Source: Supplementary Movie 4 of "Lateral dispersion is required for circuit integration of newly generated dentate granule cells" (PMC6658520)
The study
The authors follow newly generated dentate granule cells (DGCs) in the adult mouse hippocampus during the first days after their birth, before they join the circuit. New DGCs arise in the subgranular zone, a neurogenic zone between the granule cell layer and the hilus. A retrovirus encoding GFP is injected into the dentate gyrus to label and birth-date them.

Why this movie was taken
It is the slice-culture counterpart of imaging done in freely moving mice. Brains were cut into 100 µm coronal sections at 4 days post injection and kept at 37 °C with 5% CO2 in a spinning disk confocal incubator (40x); the movie is described as cells at 5 days post injection. No genetic or drug perturbation is stated. Green is GFP in retrovirus-labelled newborn cells. Single panel; red text marks the "DGC layer". The printed clock runs from 0 to about 14 h; the Methods give 10 min between images, the Results 30 min. Scale bar 20 µm.

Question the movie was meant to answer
What do individual newborn neurons do over several hours, do they change position or shape, in what direction relative to the DGC layer, and how do neighbouring cells behave relative to each other?

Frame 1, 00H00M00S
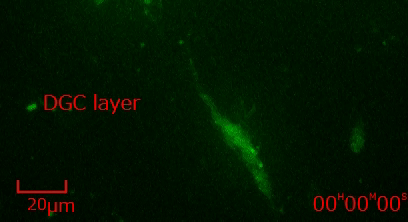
The adult dentate gyrus keeps making neurons: progenitors in the subgranular zone divide, and their daughters must leave this niche and find a place among mature granule cells. The retrovirus integrates its genome only in cells that pass through mitosis, so GFP marks progenitors dividing around injection and their progeny, and it fills the cytoplasm enough to show fine processes. The mature granule cells, glia and vessels around them are present but unlabelled. At about five days, newborn cells in other work are immature, often bipolar or with short processes, and not yet synaptically integrated. The slice asks whether they move, reshape or influence one another.

Here the main labelled profile is already polarized. It is a spindle roughly 50 µm long, tapering at one end into a thin process that runs a further 15 µm or so on the side toward the "DGC layer" label, with a much shorter tip at the opposite end. This looks like a migratory neuroblast with a leading process, though an early dendrite would look similar. Its length and two thickened regions suggest two cells lying end to end, perhaps sisters, but one still frame cannot separate them. A dim, compact labelled cell sits apart without a clear process. Movement and its direction remain to be shown.

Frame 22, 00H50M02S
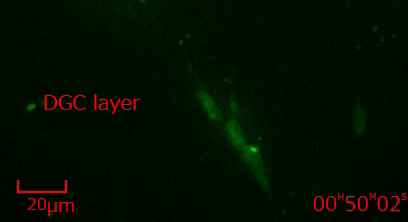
The clustered newborn cells are separating and beginning to move, which supports the earlier guess of several cells lying end to end. Within the first 10 minutes the leading cell became a distinct body about 15 µm long, occupying the base of what had been the thin process, with only a narrow neck behind it. It then advanced little through 50 minutes. A quick step followed by a pause suggests saltatory migration, with the nucleus and soma pulled into a leading process; no mitotic rounding suggests division.

The cell behind did not simply follow: by 30 minutes it showed its own branch-like process, angled away from the first cell, which later carried a swelling. The rearmost part now looks like a probable third cell, with a bright GFP spot at its front that could be an accumulation or overlap. The isolated cell elongated and travelled about 8 µm more steadily while nearby specks stayed put, so slice drift cannot explain it. The cells, the background and a stationary speck all dim by 50 minutes, so the dimming says nothing about GFP or viability in any one cell.

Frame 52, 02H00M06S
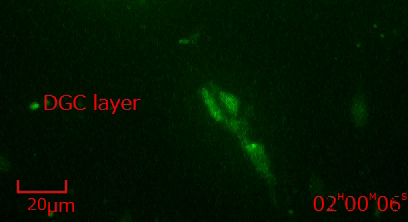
The middle newborn cell appears to make its own saltatory step, this time past its neighbour. For about 50 minutes it explored more than it travelled: its soma stretched into the side process, which then narrowed and had almost withdrawn by 1 h 40. Within the next 20 minutes a compact soma appeared some 12 µm ahead, beside the leading cell, with a thinner labelled strand stretching back to the rear cell. Rapid nuclear and somal translocation, leaving a trailing process, is the likely explanation, although another cell rising into focus could look similar.

The leading cell hardly advanced, and its fine process faded, by retraction or by leaving the focal plane. The rear cell also held its place, so these neighbours move independently rather than as a chain. The isolated cell crept only 3–4 µm further. Cells, background and stationary speck brighten together again by 2 h, so the general signal change is optical rather than biological.

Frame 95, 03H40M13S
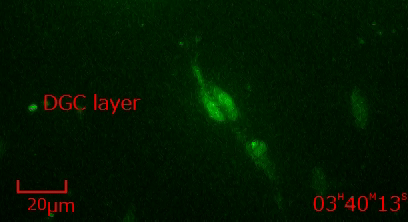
The newborn cells have entered a pause in soma movement, while the front of the pair keeps its process active. The two paired somata stay side by side and advance by no more than a micrometre or two. A thin process is visible ahead of them again within 10 minutes, so its earlier fading was probably mostly a focus effect rather than retraction. It stays faint until 3 h 20, then by 3 h 40 its first 10 µm or so is thicker and brighter. Cytoplasm may be filling it, as happens before nuclear translocation in other migrating neurons, but no such step has followed yet, and overlap hides which cell owns it.

The strand to the rear cell becomes fainter and patchy, by partial withdrawal or by leaving focus. The rear cell gathers into a rounded soma about 8 µm across by 3 h 40, leaving a dim tail. This could be contraction before a step or early mitotic rounding; its bright spot persists.

The isolated cell remodels its rear. A labelled swelling lies 20–25 µm behind it at 2 h 10–2 h 20, is joined to the soma by a strand at 2 h 50, and by 3 h 20 has become a short, blunt tail. The cell is probably drawing in a long trailing process after its earlier advance, though a process from an unseen cell behind is not excluded.

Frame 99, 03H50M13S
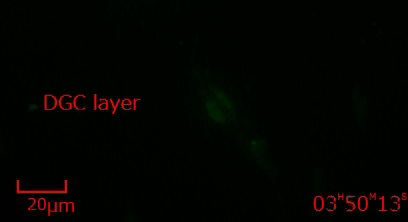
The newborn cells stay in their pause over these 10 minutes, with no clear soma step or division. GFP signal falls abruptly in all the labelled cells, the background and the stationary speck near the layer label together, so this is a change in illumination or detection, not GFP loss or cell death.

The paired somata remain side by side, with any shift within a micrometre or two. The thickened process ahead of them has therefore not yet been followed by nuclear translocation, although its own fading cannot be read as retraction at this signal level. Two very faint strands now seem to run forward from the pair, perhaps one per cell, which would fit two independently polarized neuroblasts, but this needs a brighter frame. The rear cell keeps its position and its bright spot at the front, favouring a stable local GFP accumulation; its rounded outline is too dim to separate contraction from early mitosis. The isolated cell also holds its place.

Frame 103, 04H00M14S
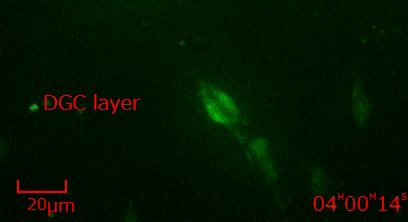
The newborn cells remain paused, but the returning GFP signal shows that they kept their processes. Cells and background recover together within 10 minutes, confirming that the dimming was not a loss of GFP or of viability. The paired somata stay side by side with no forward step, and the isolated cell holds its place.

A thin strand runs clearly again, about 18 µm back from the pair and along the flank of the rear cell, so the trailing process had mostly slipped out of focus rather than been withdrawn. A persistent trailing process would fit a cell whose soma has moved ahead faster than its rear retracts. The rear cell is a teardrop with a long tapering tail, which argues against mitotic rounding.

Its bright spot is gone, weakening the idea of a stable GFP accumulation. Ahead of the pair only a short stub shows; a focus change or retraction could explain this.

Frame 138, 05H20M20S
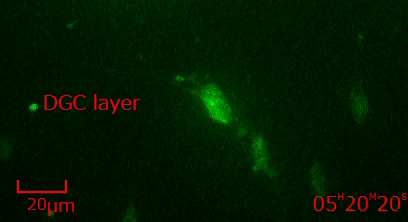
The paired newborn cells keep probing toward the layer side without committing their somata to a step. By 4 h 40 a tapered process reaches about 10 µm ahead; it then breaks into short, shifting branches, and by 5 h 20 a bright, growth-cone-like tip lies farther to the layer-label side. This looks like actin- and microtubule-driven exploration, with branches tried and withdrawn, although processes also cross the focal plane. The somata shift by only about 2 µm.

The dark slit between these somata closes from 4 h 40, leaving one compact outline. The cells probably slid over or pressed against each other, but their boundary is no longer resolved and fusion cannot be inferred.

Behind them, a small swelling forms along the connecting strand by 4 h 20 and barely moves while the strand thins around it, consistent with a beading, partly withdrawing trailing process. The rear cell narrows into a rod and its far tail fades, without a clear advance. The isolated cell holds its place, so neighbours still behave independently.

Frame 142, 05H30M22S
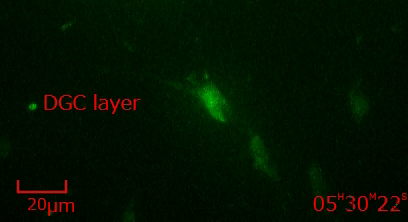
The paired newborn cells are still remodelling their processes rather than translocating their somata, which shift by no more than about a micrometre, close to the shift of the stationary speck. The bright tip ahead of them has disappeared within 10 minutes, so calling it growth-cone-like was premature; a transient varicosity or a process crossing the focal plane fits as well. Instead, a thin, faint process runs about 20 µm toward the layer side, perhaps farther, and two short protrusions remain at the front of the pair. One long process beside short side branches would suit a neuroblast selecting a leading process, but this strand could have come into focus rather than grown.

The swelling behind the pair is gone and the connecting strand is barely detectable, consistent with the trailing process being withdrawn, although the rear cell is also dimmer, so focus probably contributes. The rear cell loses its small side bulge and becomes a smoother spindle with its tail intact, without advancing. The isolated cell stays put.

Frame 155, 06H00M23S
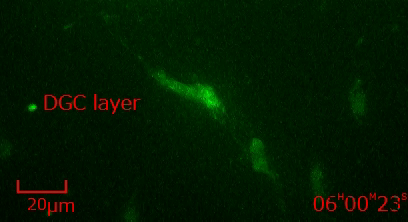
One of the paired newborn cells now appears to commit to a leading process, ending the long phase of probing without advance. Over 30 minutes, a slender process on the layer side fills progressively until it is a broad arm reaching about 20 µm from the soma, with a fine strand continuing beyond it. The arm follows the course of the base of the faint process seen at 5 h 30, so that process was probably its precursor. The short side protrusions become small beside the arm, though at least one is still present at 5 h 50, so one process dominates before its rivals are fully withdrawn, which fits leading-process selection.

The rear of the pair meanwhile thins into dim wisps, and its brightest part shifts forward only 2–3 µm. This suggests cytoplasm, perhaps one soma, being pushed or pulled into the arm, probably by actomyosin contraction and microtubule-based traction. Nuclear translocation cannot be confirmed without a nuclear marker, and focus may contribute.

The rear cell reshapes around its persistent tail without advancing, and the isolated cell stays put, so the change remains local to the pair.

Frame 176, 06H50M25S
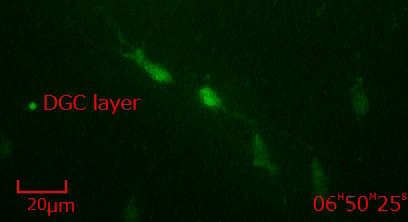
The neuroblast that built the broad arm has now moved its soma into it, leaving its partner behind. The arm fills into a distinct cell body by 6 h 10, joined to the stationary soma by a tapering neck. After a little more advance by 6 h 20, it creeps only about 2 µm by 6 h 50, with roughly 22 µm between soma centres. This fast step then pause, toward the layer side, is saltatory migration, probably driven by microtubule pulling ahead of the nucleus and actomyosin squeezing behind. The neck thins and is lost, fitting trailing-process withdrawal, while the front process forks by 6 h 50, suggesting renewed exploration.

The clean separation confirms that the merged outline hid two cells; the two somata seen earlier and the absence of rounding argue against a new division. The partner compacts in place, keeping a small side protrusion, and a faint strand behind it reaches the rear cell's sharpened front, so adhesion did not force the pair to travel together.

Behind the group, another dim labelled cell shows a faint, curved process about 20 µm long by 6 h 50, pointing toward the rear cell, without moving its soma. The rear cell barely advances and the isolated cell stays put.

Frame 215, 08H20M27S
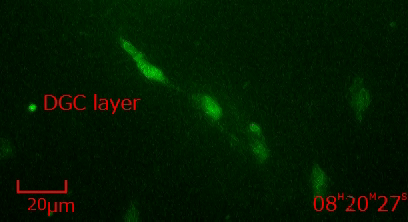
The leading neuroblast has returned to slow remodelling while the rear cell appears to break up. The leader's front fork resolves into one tapered process by 7 h 30, consistent with leading-process selection; finer strands come and go beyond it, and its thick part ends bluntly by 8 h 20. The soma creeps only about 4 µm toward the layer side, with no second step. A fine trailing strand toward the partner is evident at 8 h and 8 h 20, so the rear process was probably not fully withdrawn, as I had suggested.

The partner's soma moves gradually about 4–5 µm the other way, beyond slice drift, while a dim protrusion spreads at its front. Soma centres are now roughly 29 µm apart, so these neighbours do not move in step.

The rear cell pinches into two swellings by 7 h 30, narrows to a rod by 7 h 50, and at 8 h draws much of its GFP into one bright, compact mass. By 8 h 10 it forms two bodies almost pulled apart, the front one a ring with a dark centre; at 8 h 20 they still touch. Total GFP hardly falls, so contents are being redistributed rather than lost. Blebbing or early fragmentation of a dying cell fits best. A dilation preceding the nucleus is less likely, and the unequal, hollow bodies do not establish division.

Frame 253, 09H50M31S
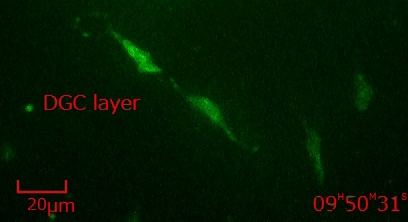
The leading neuroblast completes another saltatory cycle. Its leading process lengthens from about 9 h into a fine, curving, beaded strand, and the soma holds still until 9 h 30, then shifts roughly 8 µm into the thick process by 9 h 50. Extension before translocation fits a process that gains anchorage before the nucleus is pulled in.

The partner instead builds a process away from the layer side; its contents bulge backward and return, ending as a bipolar spindle without net travel. Soma centres are now about 35 µm apart.

The rear cell rounds into two separate balls by 8 h 40. The front one is lost by 8 h 50, leaving only dim fragments, and about half the GFP goes with it. The other, 6–7 µm across, keeps its size until 9 h 30 and is gone 10 minutes later, while the neighbouring partner stays as bright. Death by fragmentation with rapid clearance is the likeliest reading: most newborn cells in this niche die by apoptosis and are quickly engulfed by microglia (PMC7044727). Microglia are unlabelled here, and exit from the focal plane is not excluded. The partner's backward process runs close to these remains; a speck seen at 9 h 50 lies at its tip and may belong to it.

The cell farther back extends a thin process by 9 h 20 and advances about 12 µm, while the isolated cell barely moves.

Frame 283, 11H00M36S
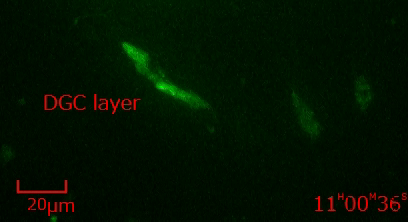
The trailing partner has now repolarized and jumped toward the layer side. Its earlier process pointing away from the layer is mostly lost by 10 h 30, while the strand linking it to the leading cell thickens and becomes beaded. Its soma holds until 10 h 40, then shifts about 13 µm within 20 minutes, filling that strand as a rod with bright GFP at its front. Process loading before a sudden step fits nucleokinesis, probably with actomyosin contraction at the rear.

The leading neuroblast meanwhile stalls. Its rear tail rounds up and its thick front process shortens, so soma spacing drops from 35 to about 25 µm. The partner may be using the leader's trailing process as a track, which softens my view that neighbours move independently, but strand ownership is unresolved and their steps remain out of phase.

The cell farther back extends a long process by 10 h 20, then moves its soma into it, about 14 µm over the interval, while the process tip stays nearly fixed, as if anchored. The isolated cell stays put.

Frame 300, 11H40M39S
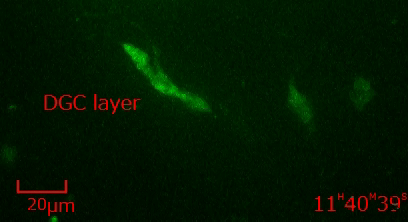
The trailing partner is now reorganizing its cell body after its step rather than taking another. Its uniform rod becomes an hourglass, with a front lobe pressed against the leading cell's tail and a rear lobe that stays in place. Cytoplasm or the nucleus may be squeezing through the waist, with actomyosin narrowing it, but GFP alone cannot locate the nucleus. Meanwhile the fine rear tail largely fades by 11 h 40, probably through withdrawal.

A side protrusion appears on the front lobe by 11 h 20 and becomes a faint process about 15 µm long, running beside the leading cell. The partner may be building its own path past it, which weakens my idea that it simply uses the leader's tail as a track. The leader stays stalled, with only an intermittent thread at its tip.

The cell farther back advances about 6 µm, mostly by 11 h 20, leaving a thin tail. Its process tip also moves forward about 4 µm, so any anchorage there was temporary. The isolated cell broadens without travelling.

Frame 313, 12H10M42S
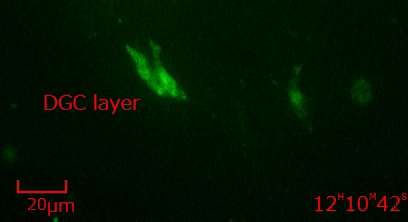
The trailing partner has made a second saltatory step along its own path, drawing level with the stalled leader. Its side process sharpens first, with a bead along it by 11 h 50 as the rear starts to move up. By 12 h the bulk of the soma has gathered at the base of this process, leaving a tapered tail, which shortens by roughly 6 µm in the next 10 minutes. A loaded process, a somal jump and then tail withdrawal fit nucleokinesis, probably by microtubule traction in front and actomyosin contraction behind, though the nucleus is unlabelled.

A dark cleft now separates the two cells. The leader extends back along the partner's flank, so part of what I called the partner's front lobe was probably the leader's rear. The leader slims without advancing.

The cell farther back extends a beaded process about 5 µm ahead while its soma compacts and shifts only about 3 µm, perhaps preparing another step. The isolated cell rounds slightly in place.

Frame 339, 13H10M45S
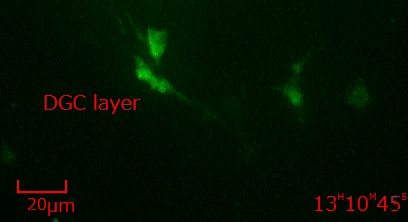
The trailing partner overtakes the stalled leader in a third saltatory step, so the two have exchanged places. Its side process first swells and flares at the tip by 12 h 40, while the soma holds still. The neck then widens, and between 12 h 50 and 13 h 10 the cell contents pass through it, placing a compact soma about 16 µm ahead with only a short tail. This again fits nucleokinesis through a dilated process, probably with rear actomyosin contraction; two cells were already distinct, so it is not division.

The leader's front tip draws back about 6 µm, mostly after 12 h 50, as its neighbour passes, while a process roughly 25 µm long becomes plain on the side away from the layer. This may be the start of reversed polarity, as the partner showed earlier. A fainter strand lay close to this course at 11 h 50, however, so a persisting trailing process that thickened or came into focus is also possible. Because it stays with the leader after the cells separate, part of the tail I gave the partner was probably the leader's. Faint beaded strands ahead have uncertain owners.

The cell farther back extends a fine process some 13 µm past its fixed bead and starts a side process, without a somal step. The isolated cell barely moves.

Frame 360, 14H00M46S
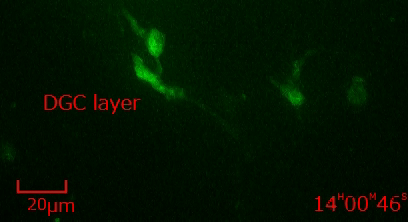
The former trailing partner, now in front, pauses and loads its leading process, the stage that came before its earlier steps. Its soma rounds into a smooth oval but stays within a micrometre, while the strand ahead fills into a tapered arm about 13 µm long by 14 h. That arm now clearly joins this soma, settling the ownership of at least one strand ahead. A thin trailing thread about 10 µm long curves back to the old leader's flank from 13 h 30, so the short tail I described was probably incomplete; touching and overlap cannot be separated.

The old leader strengthens its reversed polarity. Its rear flares by 13 h 40, then becomes a broad, blunt extension about 5 µm farther from the layer side, with a faint beaded strand beyond. Its front stays put, so the cell stretches rather than steps, probably as cytoplasm enters the process.

The cell farther back keeps its soma in place while its rear tail fades and a side process lengthens slightly toward the layer side, perhaps competing with its existing one. The isolated cell barely moves.

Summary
Newborn cells, born in the subgranular zone and labelled with GFP by retrovirus as they divide, move in this slice by saltatory migration. A process extends and fills with cytoplasm, the soma jumps into it, then pauses while the rear remodels. An early clump resolved into separate cells (0–2 h), then mainly probed with its processes until about 5 h 30. One cell of the front pair filled a broad arm by 6 h, moved its soma into it by 6 h 10–6 h 20, and stepped again by 9 h 50. Its partner reversed polarity, jumped about 13 µm (10 h 40–11 h), and overtook the stalled leader by 13 h 10. It then paused while its arm filled, as the old leader stretched backward. A cell farther back advanced about 35 µm, nearly all between 9 h and 12 h; the isolated cell moved mainly in the first 2 h, then apparently drew in a long rear process. A rear cell broke into rounded bodies from 8 h 10 and was gone by 9 h 40. Forces are inferred: in other migrating neurons microtubule motors pull the nucleus, and actomyosin squeezes from behind or pulls from the leading process, depending on cell type (PMC7490296).

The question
Partly answered. Individual cells clearly change both position and shape (0 h, 6 h, 11 h and 14 h). Stationary specks shift by only 1–2 µm until about 9 h; later two of them move several micrometres in opposite directions, so there is no uniform drift, but late shifts of a few micrometres are less secure. The main steps, 8–19 µm within 10–30 minutes, are well beyond this. The front pair shifts obliquely, partly toward the "DGC layer" label. The cell farther back and the isolated cell travel largely across that direction, so my phrase "toward the layer side" was too simple for the group. Because no layer border is marked, radial and lateral movement cannot be properly separated. Neighbours separate, touch and swap order, stepping out of phase (11 h to 14 h). This is a leapfrog-like exchange by individual cells rather than a coordinated chain, but does not establish attraction or repulsion. Overlap and focus leave some cell identities uncertain.

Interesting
First, polarity may reverse in both paired cells: the partner points backward, then jumps forward by 11 h, and the old leader's front draws back while its rear extends as it is overtaken. Contact may redirect their polarity. I am moderately sure of the partner's reversal, less of the leader's, whose rear process may be an old trailing one; the cause is a guess. Tracking centrosomes and contacts in two colours, with isolated cells as controls, would test it.

Second, the partner advances along the strand to the leader, then builds a route past it (10 h 30–13 h 10). A neighbour's process might serve as a brief track. Confidence is low to moderate, because strand ownership is unresolved. Multicolour labelling and laser-cutting the strand would test it.

Third, the rear cell gathers into a bright mass at 8 h, splits into a ring and a second body, then loses each ball within about 10 minutes (8 h 50 and 9 h 40) while its neighbour stays bright. This looks like early death and rapid clearance, as microglia do in this niche (PMC7044727); confidence is moderate, because each ball may have left focus. Deep z-stacks with a caspase reporter and labelled microglia would distinguish these.

